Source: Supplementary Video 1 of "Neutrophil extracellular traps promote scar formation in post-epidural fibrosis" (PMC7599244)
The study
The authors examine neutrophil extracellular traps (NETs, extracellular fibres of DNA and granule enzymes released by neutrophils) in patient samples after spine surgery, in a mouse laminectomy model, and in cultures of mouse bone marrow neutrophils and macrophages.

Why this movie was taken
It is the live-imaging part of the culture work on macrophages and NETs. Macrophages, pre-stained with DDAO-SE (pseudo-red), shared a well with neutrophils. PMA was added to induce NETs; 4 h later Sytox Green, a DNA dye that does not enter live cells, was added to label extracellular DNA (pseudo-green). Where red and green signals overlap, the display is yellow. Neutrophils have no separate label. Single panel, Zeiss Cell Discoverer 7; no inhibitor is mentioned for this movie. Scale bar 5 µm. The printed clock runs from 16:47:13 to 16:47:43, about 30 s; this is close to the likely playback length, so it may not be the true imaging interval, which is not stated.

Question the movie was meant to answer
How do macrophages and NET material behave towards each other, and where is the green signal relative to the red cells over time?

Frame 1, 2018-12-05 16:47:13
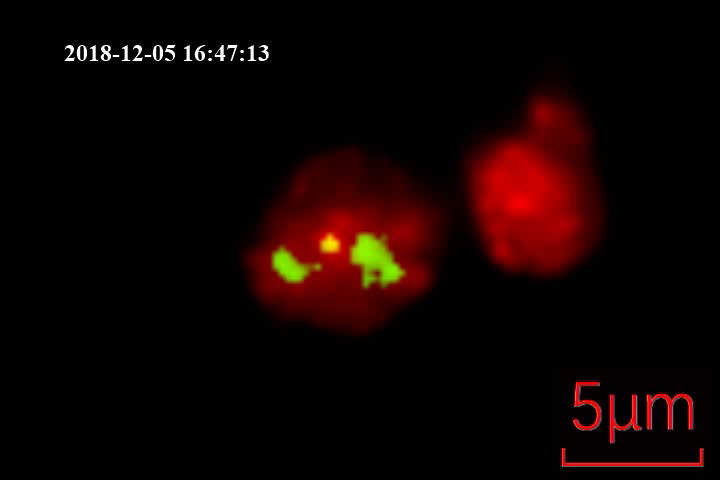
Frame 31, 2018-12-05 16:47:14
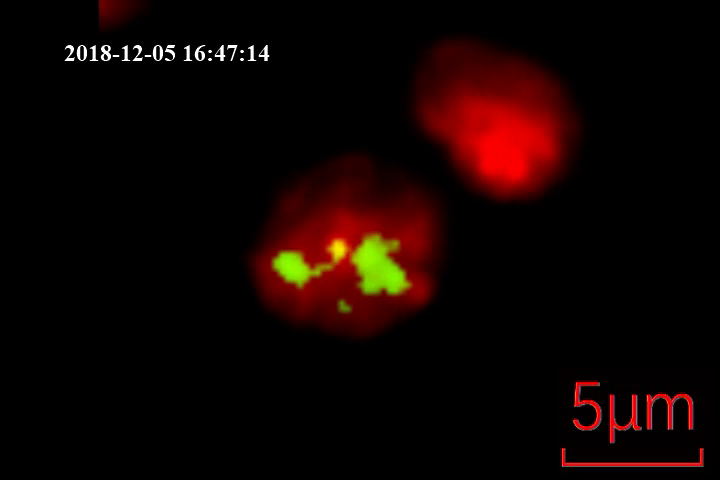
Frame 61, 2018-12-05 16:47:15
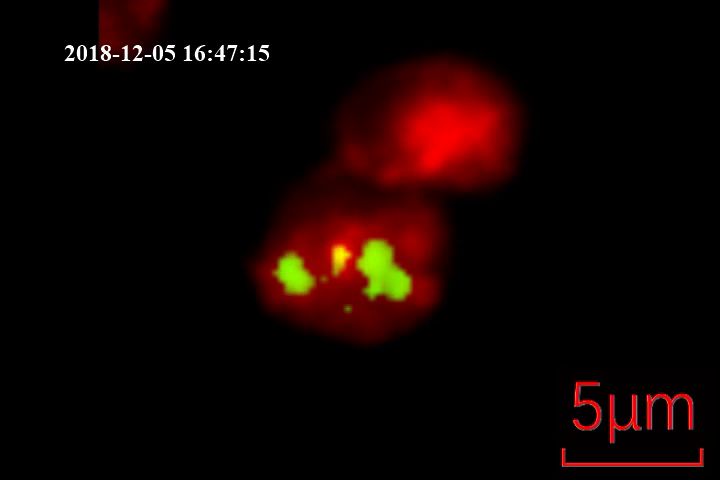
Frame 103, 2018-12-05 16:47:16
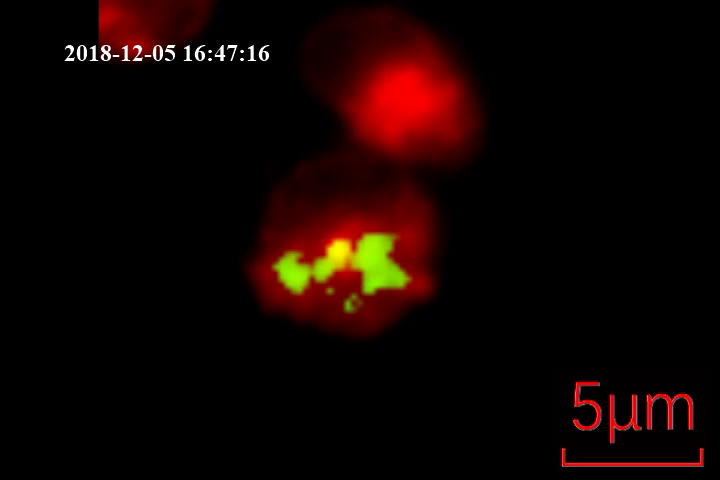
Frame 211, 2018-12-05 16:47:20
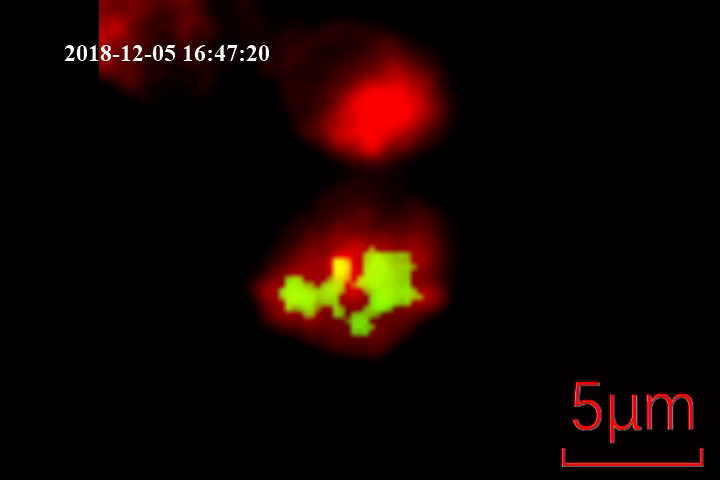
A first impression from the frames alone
Sytox-positive DNA grows and joins inside one motile cell with no fragment arriving. Seen: separate pieces enlarge, fill in and fuse into one mass about 5 µm long, and no DNA arrives from outside. The notes measured about a 3.5-fold rise in area over the whole movie. The cell still makes new protrusions (frames 283-469). Known: Sytox needs a permeable membrane or exposed DNA, and PMA can also trigger DNA release in macrophages in other work. Inference: this may be a nucleus slowly becoming dye-accessible, either the cell's own at an early stage of trap formation or that of an engulfed neutrophil, rather than capture of finished NETs. A DNA-permeable cell that still moves would be notable. The hard, jagged Sytox edges beside soft DDAO-SE edges suggest a thresholded display, which could exaggerate the growth.

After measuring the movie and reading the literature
DNA stain spreads inside one red-labelled immune cell
In the one cell of a film said to show a macrophage swallowing neutrophil DNA nets, the DNA stain is already within the cell at the first frame and then spreads from there with nothing visibly arriving, but a hard display cut-off hides faint DNA and inflates the growth, and whose DNA it is cannot be told.

The decisive test, a raw total of DNA-stain brightness, cannot be run. The movie keeps only a clipped display: green is missing below about 100-130 of 255, with about ten times fewer in-between pixels at its borders than red has. What follows rests on one cell in one movie.

What is seen is plain. Three large green pieces lie within the outline of one red-labelled cell at the first frame. They enlarge 2.3-fold in displayed area by frame 389 and threefold by the end, and mostly join. In none of the 151 distinct images does visible green lie outside the red cells, while the same test flags all 151 when the green is shifted aside. So the movie does not film arrival; faint traps, or traps arriving from above or below, would be missed.

The size of the growth is not trustworthy. If hidden pixels began just below the cut-off, the true rise by frame 389 is 1.3-1.6-fold at constant gain, and as little as 1.03-1.25-fold if gain rose by 1.3. By the last frame, allowing for the neighbour's brightening, no rise is shown. Before frame 389 the neighbour's median red does not rise, but its brighter quarter does, by 1.23-fold, as does the carrier's red outside the mask, by 1.18-fold. Joining also flickers, and pixel losses nearly match gains.

The published cue, green turning yellow, does not report entry here. It follows red rising from 139 to 241 over material that overlapped the red cell from the start.

My preferred account is DNA brightening in place, exaggerated by the display, at about even odds; a mainly optical or display effect is the chief rival. Mechanism is untested. Whose DNA it is stays open. The merging resembles chromatin swelling in PMA-treated neutrophils, and mouse macrophages can form traps after PMA; but labelled traps have been seen inside macrophages too, and the carrier's dim upper part might be its own unstained nucleus. The cell covers only 30-37 square micrometres by the printed bar, so even its identity is uncertain.

'Motile and permeable' is not established: the outline changes, the green centre shifts under 2 um, and membrane state was not tested.

Fig 3D prints the first and last frames but describes only the colour change; the supplement adds nothing. Needed: raw totals, a permeant nuclear dye, marked neutrophils, z-stacks, and macrophages with PMA alone.

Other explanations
1) Display, focus or gain effect with little or no true rise: about 30%. For: cut-off near 100-130, flickering fusion, heavy saturation, red rising in the neighbour after about frame 470. Against: neighbour median red does not rise by frame 389 while green area is x2.3. Carrier-only focus change not excluded.
2) Fresh capture of outside NETs (authors' reading): about 12%. For: uptake of NETs by macrophages is known; source EM and supernatant assay. Against: 0 of 151 images with visible green outside; but NETs fainter than the cut-off or arriving along z would be missed. The yellow turn is not evidence of entry: red inside the mask rises 139 to 241 over pixels within the red cell from the start.
3) Red-green crosstalk: about 3%. For: mask lies in bright red, AUC 0.86-0.95. Against: the neighbour is as bright in red yet has one small transient speck.
4) Owner of the DNA, undecided: a three-piece then W-shaped mass resembles a lobed neutrophil nucleus, and the small cell might be a red-contaminated neutrophil; the dim upper part of the carrier could instead be its own unstained nucleus, favouring engulfed material. DDAO-SE settles neither.

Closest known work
NEAREST, opened: PMC6138659: in PMA-stimulated human neutrophils the lobes merge and chromatin area grows inside the cell before membrane rupture (phase timing n=139 cells, 5 donors). Same: merging and in-cell growth. Differs: permeant-type labelling, cell rounds up, expansion within minutes. Left as new: only that similar-looking growth is seen with an impermeant dye in 1 red-labelled cell published as NET ingestion; mechanism untested.
PMC13012954 (opened): impermeant dye becomes visible at first membrane leak, before DNA release; HL-60 and mouse neutrophils.
PMC10638184 (opened): mouse BMDMs form traps after PMA, imaged with Sytox Green at 18 h.
PMC8732379 (opened): time-lapse Sytox Orange entry in THP-1 macrophages after eCIRP.
PMC7977263 (opened): Sytox-labelled NETs seen within CD14+ macrophages after DNase.
PMC13574648 (opened): live macrophage-neutrophil co-culture; says Sytox kinetics cannot separate NETs from other DNA release.
PMC5423591 (opened): live NETosis; nuclear swelling first with PMA. PMC13105093 (not opened): vital NETosis cytoplasts.

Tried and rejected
Cut-off estimate from eroded masks: replaced, since erosion itself removes dim edges; native-pixel test used instead. Global gain as the whole cause up to frame 389: not favoured but not excluded above about 1.3-fold; over the whole movie it cannot be rejected. Frame-5 pieces against later brightest pixels: Dice 0.79 against an erosion control of 0.74 at frame 215, 0.73 against 0.62 at 293; no advantage at frames 35-65; too weak to use. Stepwise green-red correlation: -0.003 carrier, -0.19 neighbour, which gives no support for shared gain but is uninformative given noise. Corner cell as gain control: too variable. Printed-clock rates: implausible. Search for Sytox inside phagocytes and for moving NETosing cells: no direct match.

